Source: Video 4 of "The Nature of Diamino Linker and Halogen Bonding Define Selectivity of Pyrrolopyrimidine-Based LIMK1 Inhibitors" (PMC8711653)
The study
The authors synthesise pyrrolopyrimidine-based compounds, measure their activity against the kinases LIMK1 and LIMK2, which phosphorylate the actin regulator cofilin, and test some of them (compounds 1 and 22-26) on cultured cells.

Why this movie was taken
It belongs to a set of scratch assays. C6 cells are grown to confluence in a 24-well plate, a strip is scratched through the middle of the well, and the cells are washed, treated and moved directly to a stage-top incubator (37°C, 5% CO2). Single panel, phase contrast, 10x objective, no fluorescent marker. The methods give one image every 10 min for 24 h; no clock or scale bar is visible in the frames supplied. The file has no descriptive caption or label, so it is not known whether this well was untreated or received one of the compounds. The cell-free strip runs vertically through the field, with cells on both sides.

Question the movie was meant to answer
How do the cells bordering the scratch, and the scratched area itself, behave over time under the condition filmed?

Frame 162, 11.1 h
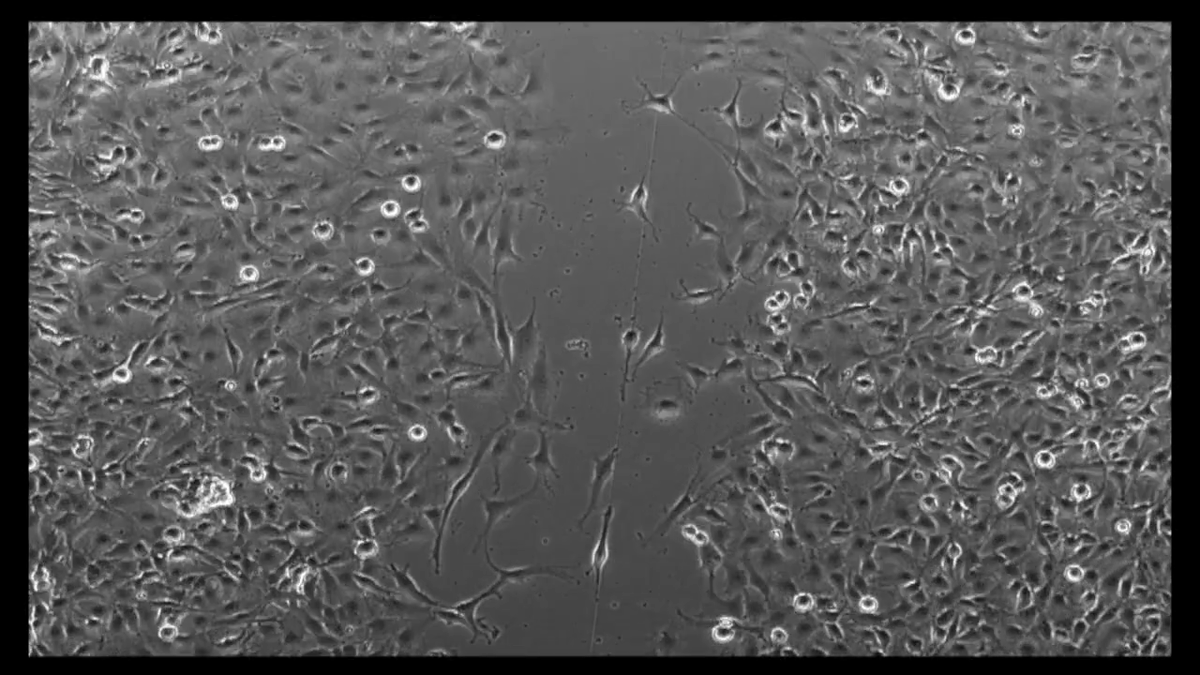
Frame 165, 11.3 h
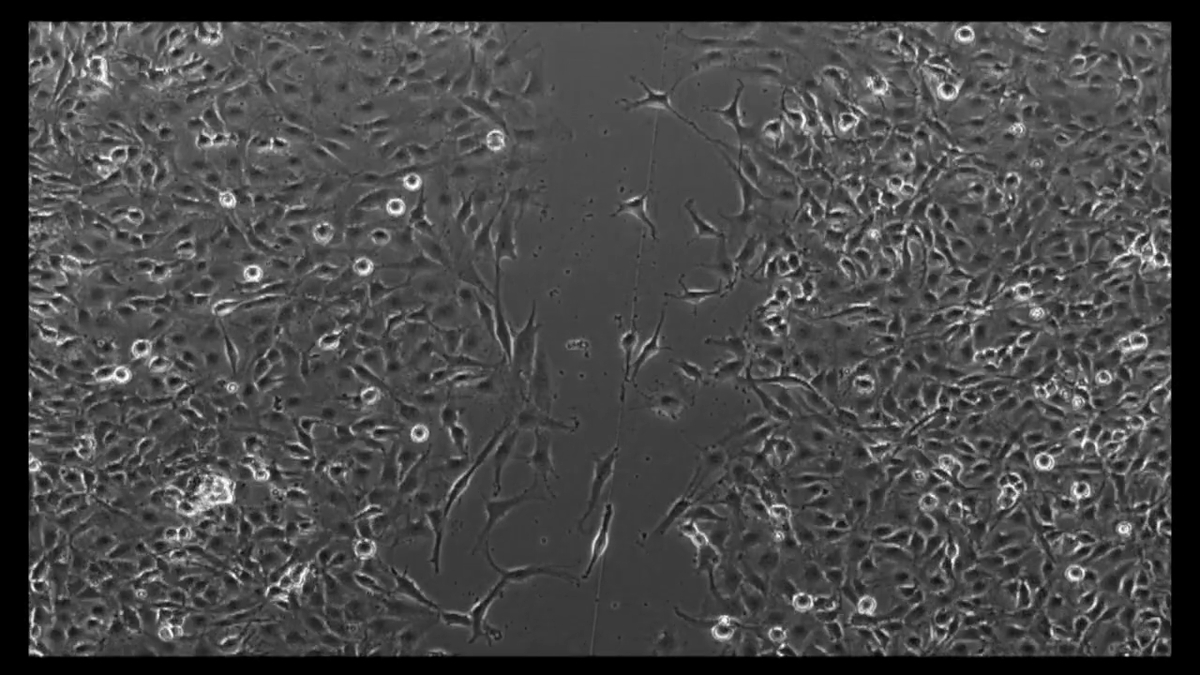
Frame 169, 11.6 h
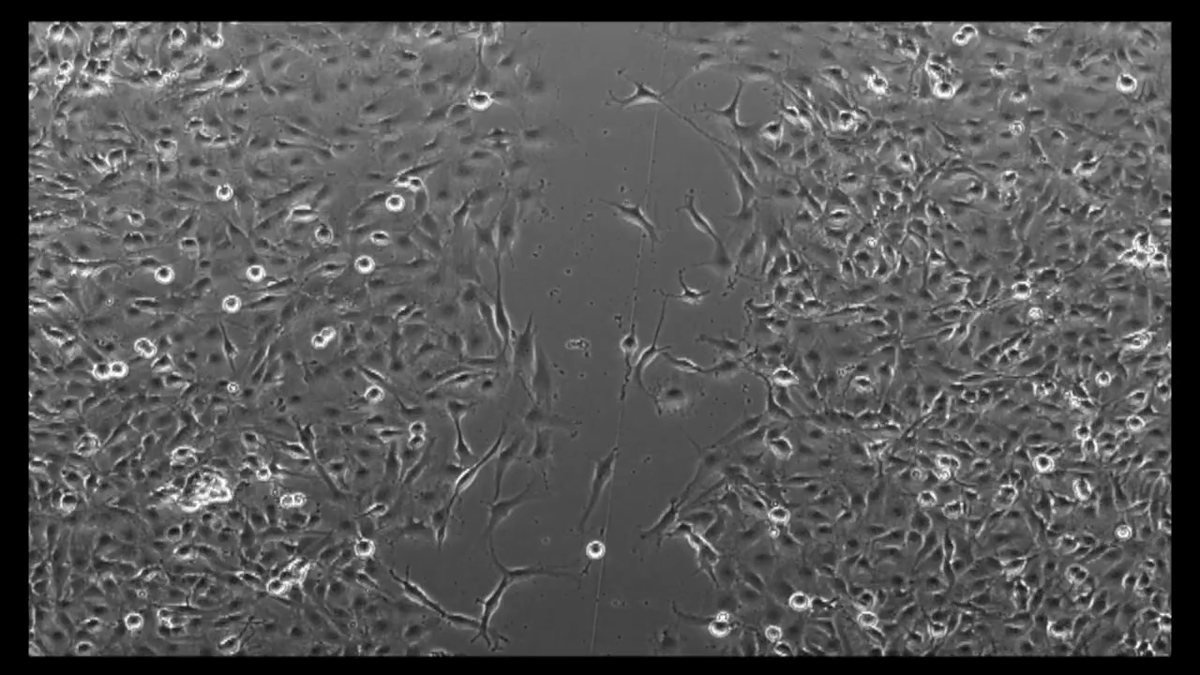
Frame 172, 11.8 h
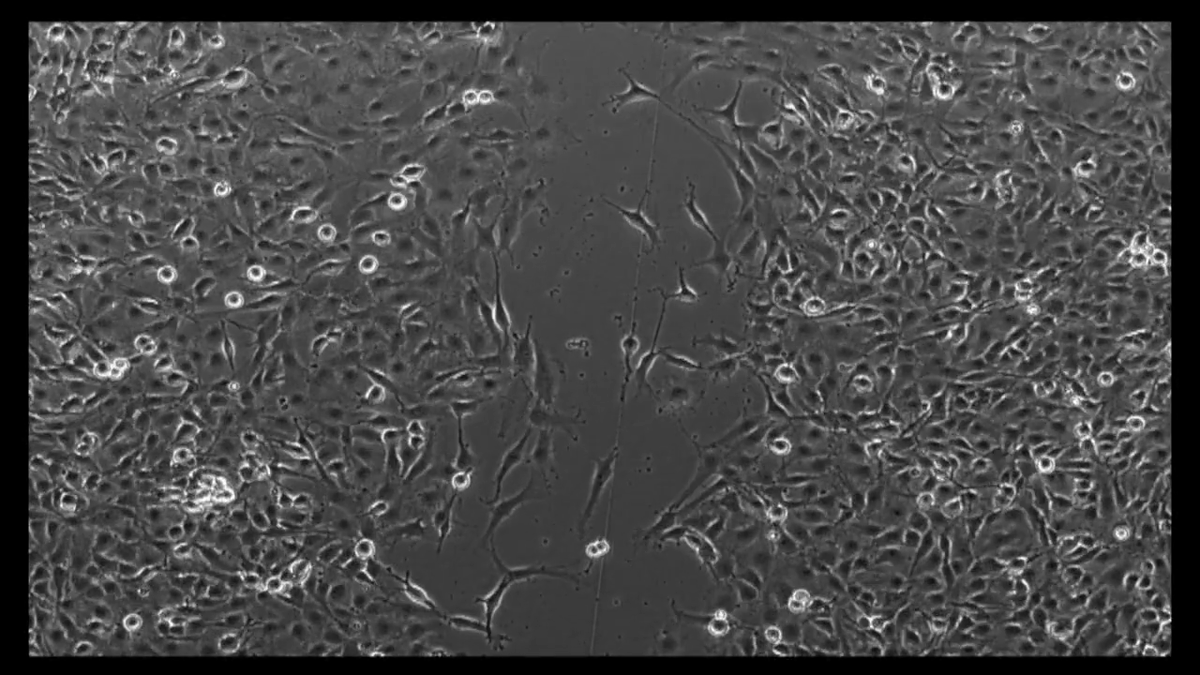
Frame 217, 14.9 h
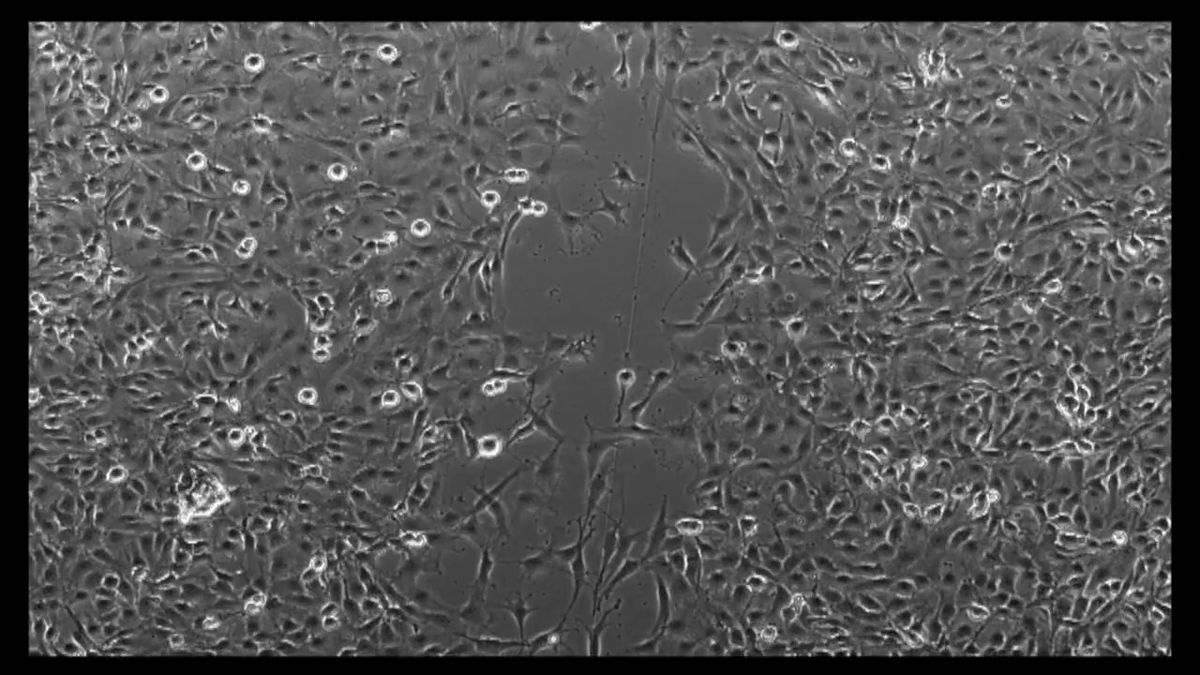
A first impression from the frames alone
New fixed foci of piled-up refractile cells form inside the layer hours after scratching. The notes explain refractile clumps mainly as peeled or piled cells. Seen: several clusters appear later and far from the cut. One is faint near the outer edge at about 10.2 h and distinct by 11.1-12.3 h. Another is present by 14.9 h. A third forms at about 16.4-17.1 h where several round cells lie along an aligned band. A fourth is present by about 17-18 h. Each then stays nearly in place for several hours, and some do so almost to the end, while neighbouring cells rearrange. Established: dense transformed cells can lose contact-limited growth and form multilayered foci. Inference: local crowding or weak substrate adhesion makes cells accumulate on one another, an early aggregate-forming behaviour running alongside closure. Groups of dying cells are the main alternative.

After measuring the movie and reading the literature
Long-lived cell clumps form beside closing scratch
While a scratch in a layer of rat glioma cells closes, four of four reported bright clumps really do form deep in the layer and stay within about one cell width for hours, but the same automatic search finds about 70 such spots across the field and similar ones in all five other wells examined, and their cause is not established.

What could not be tested comes first. Single-plane phase contrast cannot show that cells are piled in height; there is no dye for death; nuclei were not counted; and cells were not tracked into or out of the clumps. The cause therefore remains open.

What is seen is narrower. As the wound closes, 4 of 4 named bright clumps form well behind the border and last for hours. Their centres wander about 11-26 px, roughly one cell width, over 5-9 h. 'Fixed' is too strong: the outer clump fades at about 14 h and re-forms, and the one nearest the strip loosens before the end.

They are not special to the right layer. The same search finds 70 new persistent spots, 35 at x>730 and 35 elsewhere, 23 lasting over 5 h, and a larger clump on the left persists from about 5.6 h. Persistent spots exceed a shuffled control in this movie and in 5 of 5 others opened. The shuffle removes all persistence, so this does not prove piles. Spot number rises here, from 16-26 to 30-41, but the covered area about doubles too, and Video 7 shows no rise.

Close views show mixed contents. One of four, the band clump, includes a clear division. All four hold bright spheres or granules at some time, beside cells with ordinary dark bodies. This was judged by eye without blinding.

The attractive idea is that cells gather round corpses. In three sequences debris comes first. On all spots, an apparent excess of granularity disappeared after matching for brightness density (0.68 vs 0.68, n=70, p=0.49; likewise in three more movies). Granular sites did not go on to form spots more often, and did so less often in Videos 3, 6 and 7. The measure detects a visible granular patch, so it is not blind, but it is crude.

The likeliest account, at about 0.5, is ordinary crowding and turnover in a dense transformed layer. An early aggregate-forming behaviour is not shown.

The source's scratch figure, supplement and the passages read do not mention clumps. The nearest opened relative is corpse gathering by astrocytes after a scratch; uptake of dead cells by many cell types is also known. What remains is a modest descriptive case in unlabelled wells. Nuclear labelling, a viability dye and z-stacks would settle it.

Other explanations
1. Clumps gather round dead cells that neighbours collect or engulf; about 0.15. For: debris is seen before the clump in 3 sequences (F2, F4 and the left clump). Against: in spots matched for bright density, granularity about 2 h before birth is not raised (main 0.68 vs 0.68, n=70, p=0.49; Videos 3, 6, 7: n=29, 41, 23, p=0.93, 0.73, 0.63), and granular sites are not more likely to become spots 2-4 h later (main 0.057 vs 0.044, p=0.40; in Videos 3, 6, 7 significantly LESS likely, 0.010 vs 0.026, 0.013 vs 0.029, 0.010 vs 0.022; p=0.0004, 0.00015, 0.03). The measure does detect the visible left granular patch at the 0.89-0.99 percentile.
2. Dead-cell clumps without living cells; about 0.07. Against, by eye: cells with dark bodies and normal outlines form much of F1 at 11.7-12.2 h and F3 at 22.5-23.8 h. No dye.
3. Unrelated successive mitoses; about 0.08. For: F3 at 15.5-16.3 h. Against: rounding in mitosis usually lasts about an hour (general knowledge, not measured here), so one division cannot hold a site for 5-8 h; a chain of them was not excluded by tracking.
4. Floating debris that landed; about 0.03. Against, by eye: build-up over several images.
5. Drift, splice or brightness artefact: unlikely for the four named clumps after registration and background normalisation; flicker frames exist but last single images.

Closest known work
Nearest opened: PMC3312890 (opened). After a scratch in mixed neural cultures, astrocytes gather and engulf dead cells over hours by time-lapse. Same: glial-type cells, scratch, corpses held at sites. Different: normal mouse astrocytes that do not migrate, with electron and confocal microscopy; here C6 tumour cells, and our matched tests do not support seeding by debris.
PMC6695441 (opened): 21 normal cell lines engulf dead cells, and cancer-cell engulfment is described as long known. Different: dye-based cell-in-cell counts, no clumps in a layer.
Abstract or opening only, not opened: PMC10019763, crisscross multilayering of myoblast sheets; PMC3422298, migration-dependent aggregation; PMC9031767, C6 spheroids from drops, not from a flat layer; PMC12247727, alignment defects in glioma and apoptosis.
Left as new: only the description that clumps persist for hours in C6 scratch movies. Eight title-and-abstract searches found no such description; that is a weak absence, since such clumps may be mentioned inside papers.

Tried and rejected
Debris seeding looked strong before matching: granularity before birth 0.67 at persistent spots vs 0.32 transient and 0.45 random. It vanished once local bright density was matched, and the forward test ran the opposite way in three movies.
The rise in spot number was first read as support for crowding; it is not corrected for the growing covered area and is no longer used that way.
Connected-component counts at low threshold merged spots into field-wide objects and were not relied on.
A check gave no output; that preparation was redone.
A link to any inhibitor was dropped: files carry no labels.
Not run because the call limit was reached: spots per covered area, nuclear density, cell tracking, blinded comparison crops, Video 5.

